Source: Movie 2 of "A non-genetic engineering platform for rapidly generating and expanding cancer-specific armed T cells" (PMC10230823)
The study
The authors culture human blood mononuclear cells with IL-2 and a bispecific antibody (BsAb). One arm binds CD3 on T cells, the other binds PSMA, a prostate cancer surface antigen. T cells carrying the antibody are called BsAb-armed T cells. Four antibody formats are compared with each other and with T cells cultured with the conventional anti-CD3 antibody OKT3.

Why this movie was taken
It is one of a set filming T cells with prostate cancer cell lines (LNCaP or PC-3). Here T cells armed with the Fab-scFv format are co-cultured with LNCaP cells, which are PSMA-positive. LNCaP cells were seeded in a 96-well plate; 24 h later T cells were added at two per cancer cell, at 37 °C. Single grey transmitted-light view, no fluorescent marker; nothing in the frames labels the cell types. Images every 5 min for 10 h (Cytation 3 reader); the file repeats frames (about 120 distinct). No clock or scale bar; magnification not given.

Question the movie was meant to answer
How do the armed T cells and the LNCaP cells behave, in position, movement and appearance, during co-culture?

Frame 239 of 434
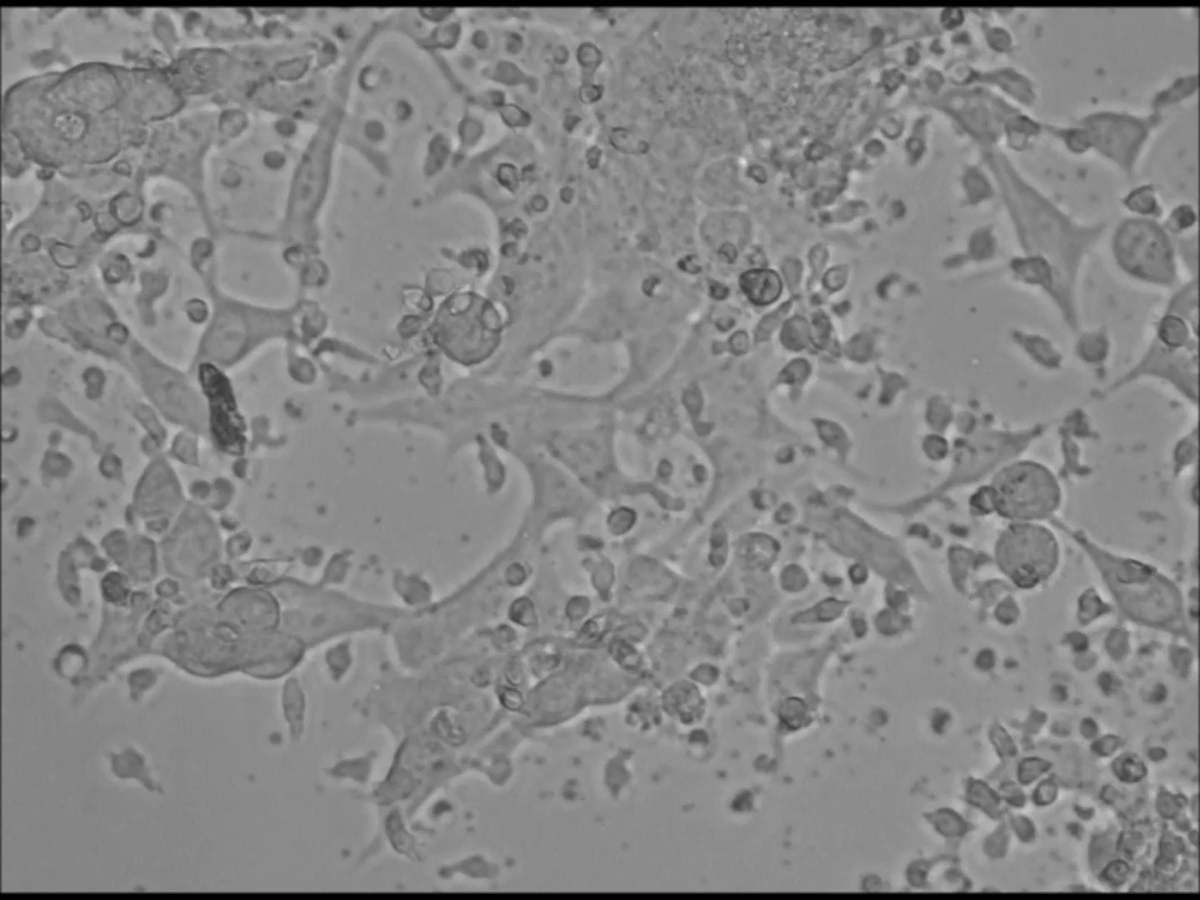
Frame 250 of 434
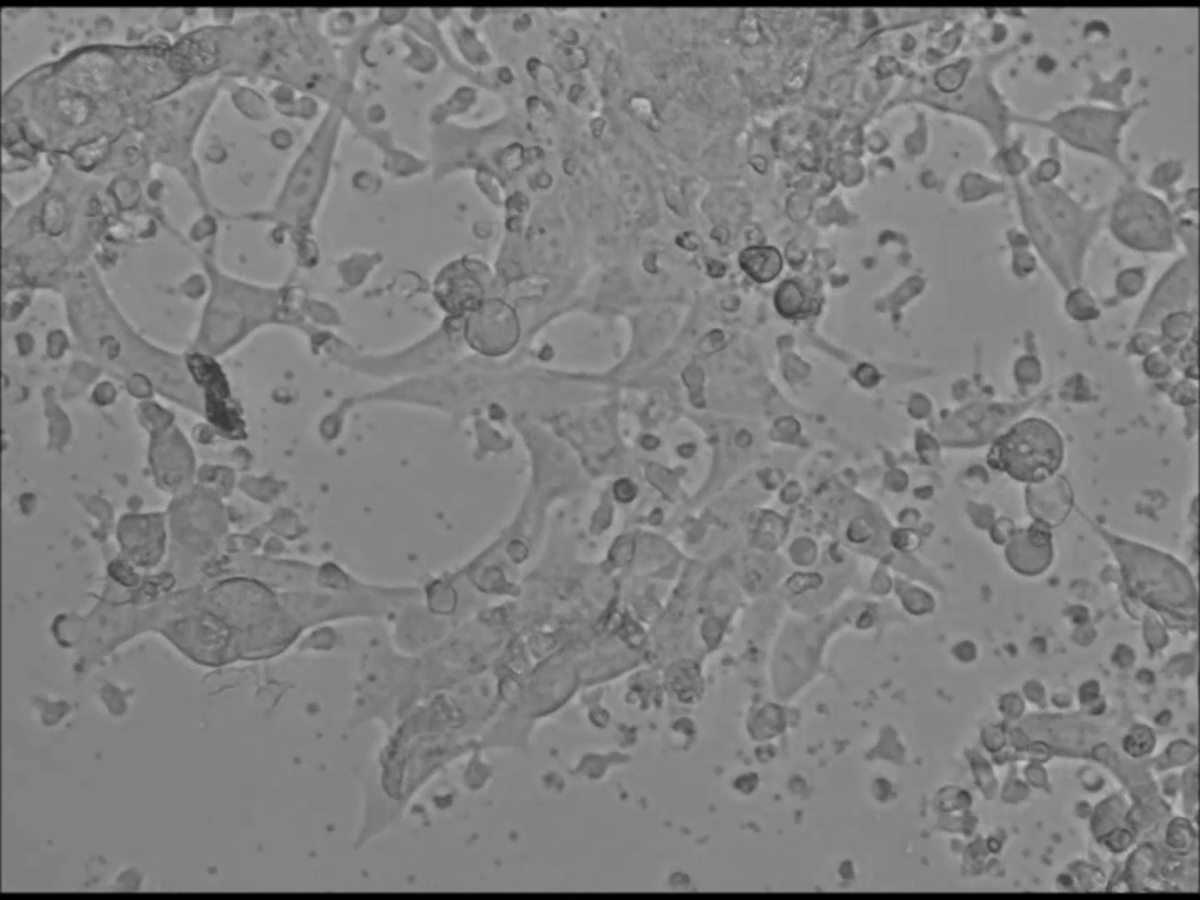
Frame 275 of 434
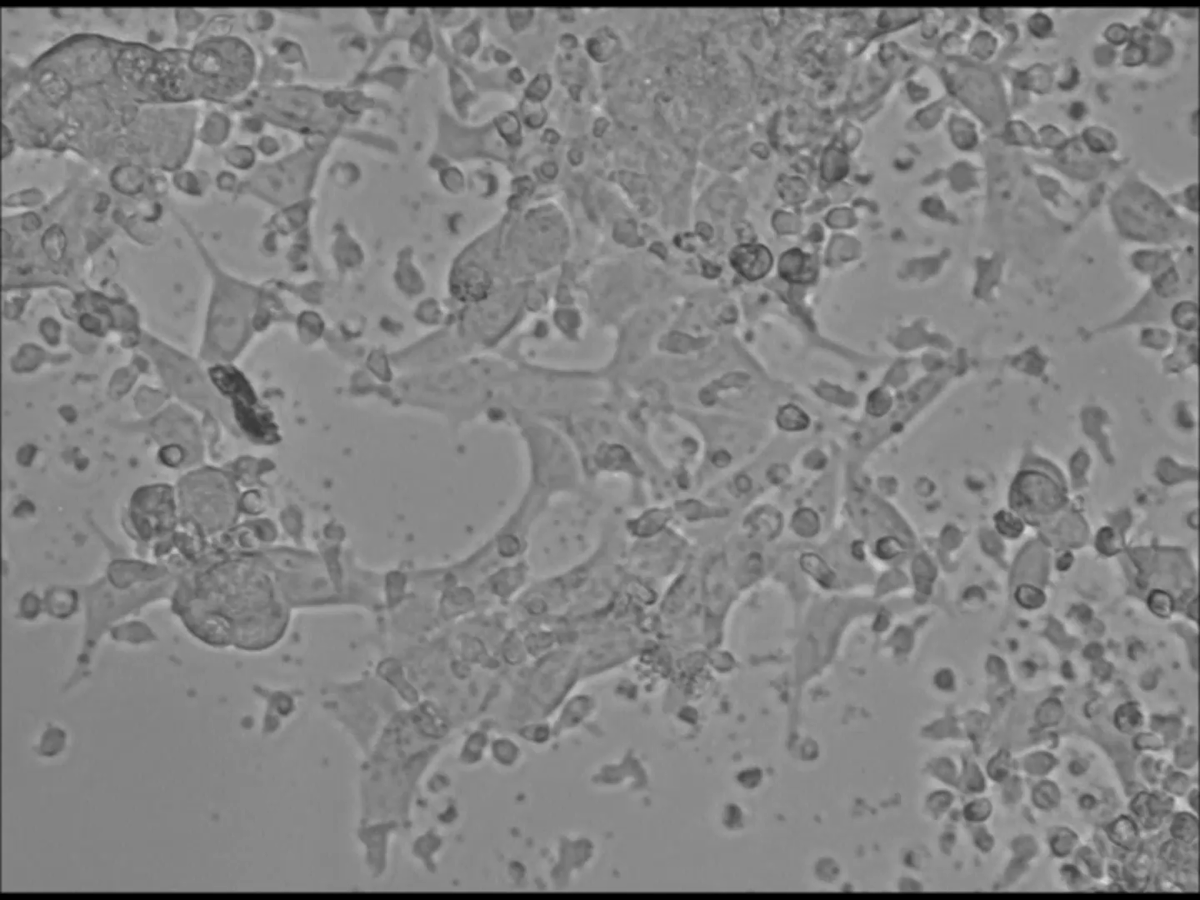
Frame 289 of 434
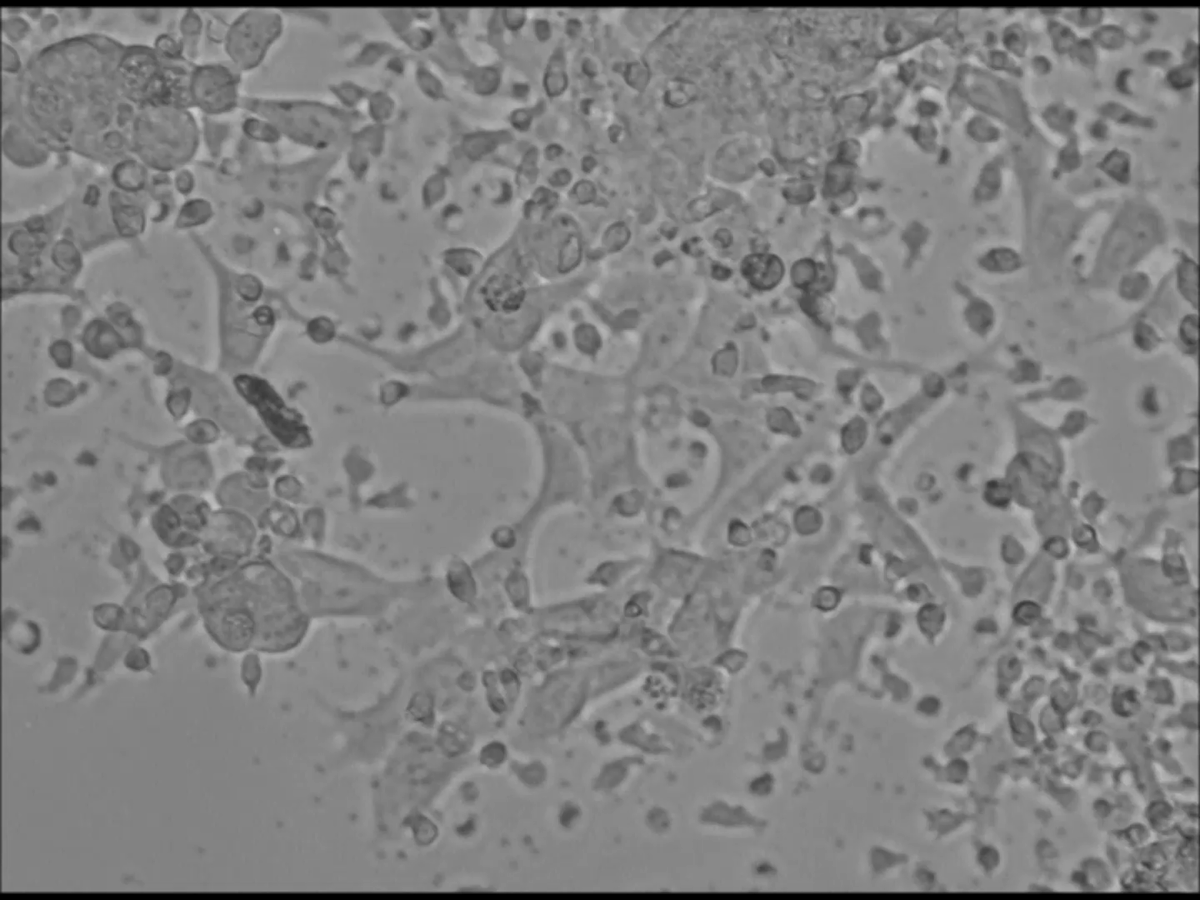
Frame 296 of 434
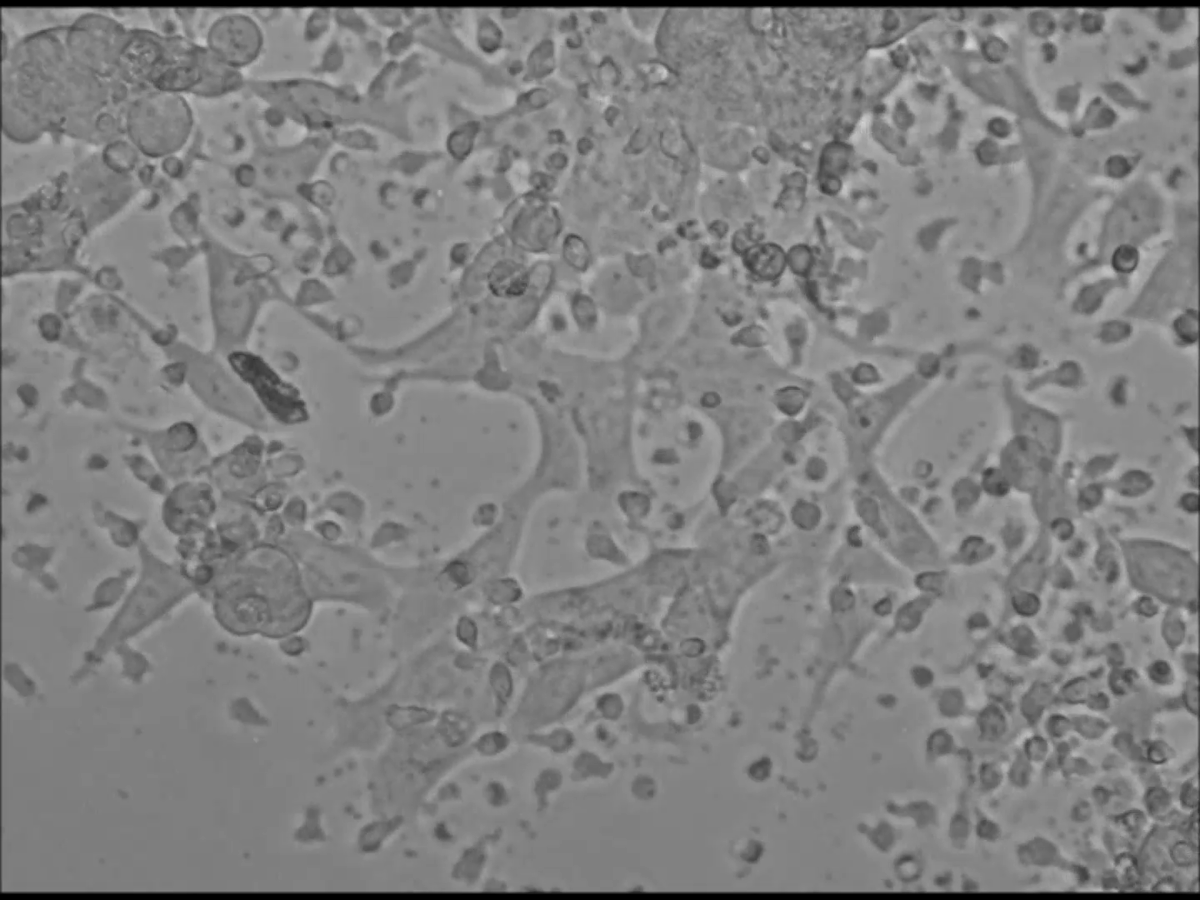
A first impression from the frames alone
Extreme clear blister or cap at division, followed by re-spreading of the same cells. Frames: at 250 the lower sphere is replaced by a pale transparent sphere and a denser one. At 257 the upper sphere is a knobbly mass under a clear round cap. By 270 it is a smooth sphere with a crescent, and by 282-296 a tapered process extends from the pair. Known: polar blebbing accompanies cytokinesis, and cells can repair perforin damage. Inference: either unusually large mitotic blebs or unequal-looking daughters at different heights, or a sublethal membrane hit during mitosis that was survived. Survival after such a severe appearance would warn against scoring blisters as kills in transmitted light.

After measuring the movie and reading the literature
The clear cap is probably a daughter cell
Two rounded cancer cells appear to divide about 15 minutes apart, and the clear "blisters" beside them are best read as two of their four daughter cells, which then flatten out normally.

Not testable here: there is no nuclear marker, z-stack, dye or T-cell-free LNCaP movie, so the identity of the clear bodies rests on following them by eye.

The first reader saw two large spheres develop a clear sphere and a clear cap, then re-spread, and suggested giant mitotic blebs, daughters at different heights, or a survived membrane hit. The images are there. The best reading is the second: 2 of 2 spheres are dividing cells, and the clear bodies are daughters.

Taking every distinct image, 5 min apart, the lower cell is round at frame 217 and has divided by 246, about 40 min later. Its neighbour rounds at 235 and has divided by 257, about 30 min later. The cap narrows to a crescent as the sisters overlap, then extends as the tapered cell. The pale sphere becomes an oval, then a triangular cell. Four of four products re-spread and are followed to about frame 404, although crossing T cells obscure the end.

Sizes give weak support. For the lower cell, summed daughter volume is 0.95-1.15 of the mother with the two better mother fits, but up to about 1.5 with a poor one. The cap fit is unreliable and not used.

Some evidence points the other way. The pale sphere is nearly as bright as background at 250-253, the cap looks almost empty, and the dense upper body is knobbly and flattens late. Of three other divisions examined in this movie, only one gives a dark body overlapping a paler one; two are plain. I saw no such pair in four other movies, but these were only sampled. In MOESM7 one clear blister, granules to one side, persists without dividing beside a cell that divides normally, so blister and daughter can be told apart by following them.

The T-cell-hit idea is also weakened by the paper's own figure. At 3 of 3 time points this movie shows the same field as the OKT3-T, non-targeted, column of Fig. 3D, although the file is labelled Fab-scFv; MOESM3 resembles the Fab_scFv column. The match is by eye, and which label is wrong is unknown.

Out-of-plane division in brightfield is published (PMC7758162), as are small polar blebs (PMC8065111) and reporter-proven sublethal hits (PMC8410835). The passages of the text I read and Fig. 3 do not report this event.

Verdict: probably ordinary mitosis (about 85%), low interest. Seen: two cells become four. Inferred: daughter height and optical paleness. For these two cells, a clear cap was not a death; nothing wider is claimed.

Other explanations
1. Very large mitotic bleb(s) (about 9%). For: polar blebs occur in anaphase (PMC8065111); the upper dense body is knobbly at 257; the clear bodies are near background in brightness. Against: that paper describes small blebs; here 2 of 2 clear bodies are followed into separate spread cells. Extra small blebs on the knobbly body are not excluded.

2. Sublethal perforin hit in mitosis, then repair (about 2%). For: small round cells, probably T cells, touch both mothers; recovery from sublethal hits is known (PMC8410835). Against: two cells become four; the field matches the non-targeted control column. Not tested: no dye or calcium signal.

3. Death with a blister (about 1%). Against: 4 of 4 products re-spread. One comparison: in MOESM7 a clear blister with granules to one side persists from 364 to 403 without dividing, beside a cell that divides normally. In MOESM3 one blistered mass is taken into a clump and is not seen to re-spread.

4. Focus, jitter or compression (about 3%). Against: structures evolve consistently over more than 10 distinct images. Whole-field jitter reaches about 27 px between images, and focus may contribute to paleness.

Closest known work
NEAREST: PMC7758162 (opened, passages): brightfield movies of HEK cells in which a misaligned spindle gives out-of-plane division. Same: unlabelled division with daughters at different heights. Different: IP3R knockout, one daughter expelled; here both stay and spread, and height is inferred. Left as new: nothing beyond an example in a co-culture with T cells.

PMC8065111 (opened, passages): small polar blebs in anaphase in phase contrast. Different: small, and they do not become cells.

PMC8410835 (opened, passages): reversible sublethal CTL hits shown with calcium and nuclear-leak reporters. Different: damage is proven there, untested here.

PMC11205186, PMC10551030 (search openings only): label-free classification or annotation of mitosis and death.

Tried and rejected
Full-frame phase correlation gave false shifts of hundreds of pixels and was replaced by a border-cropped, range-limited version. The cap circle fit was rejected as probably locked to its search window, so volume conservation is not claimed for the upper cell. The figure file was not found on disk, so the field match is visual. A rounded cell in MOESM4 did not divide in the frames viewed and could not serve as a division control.

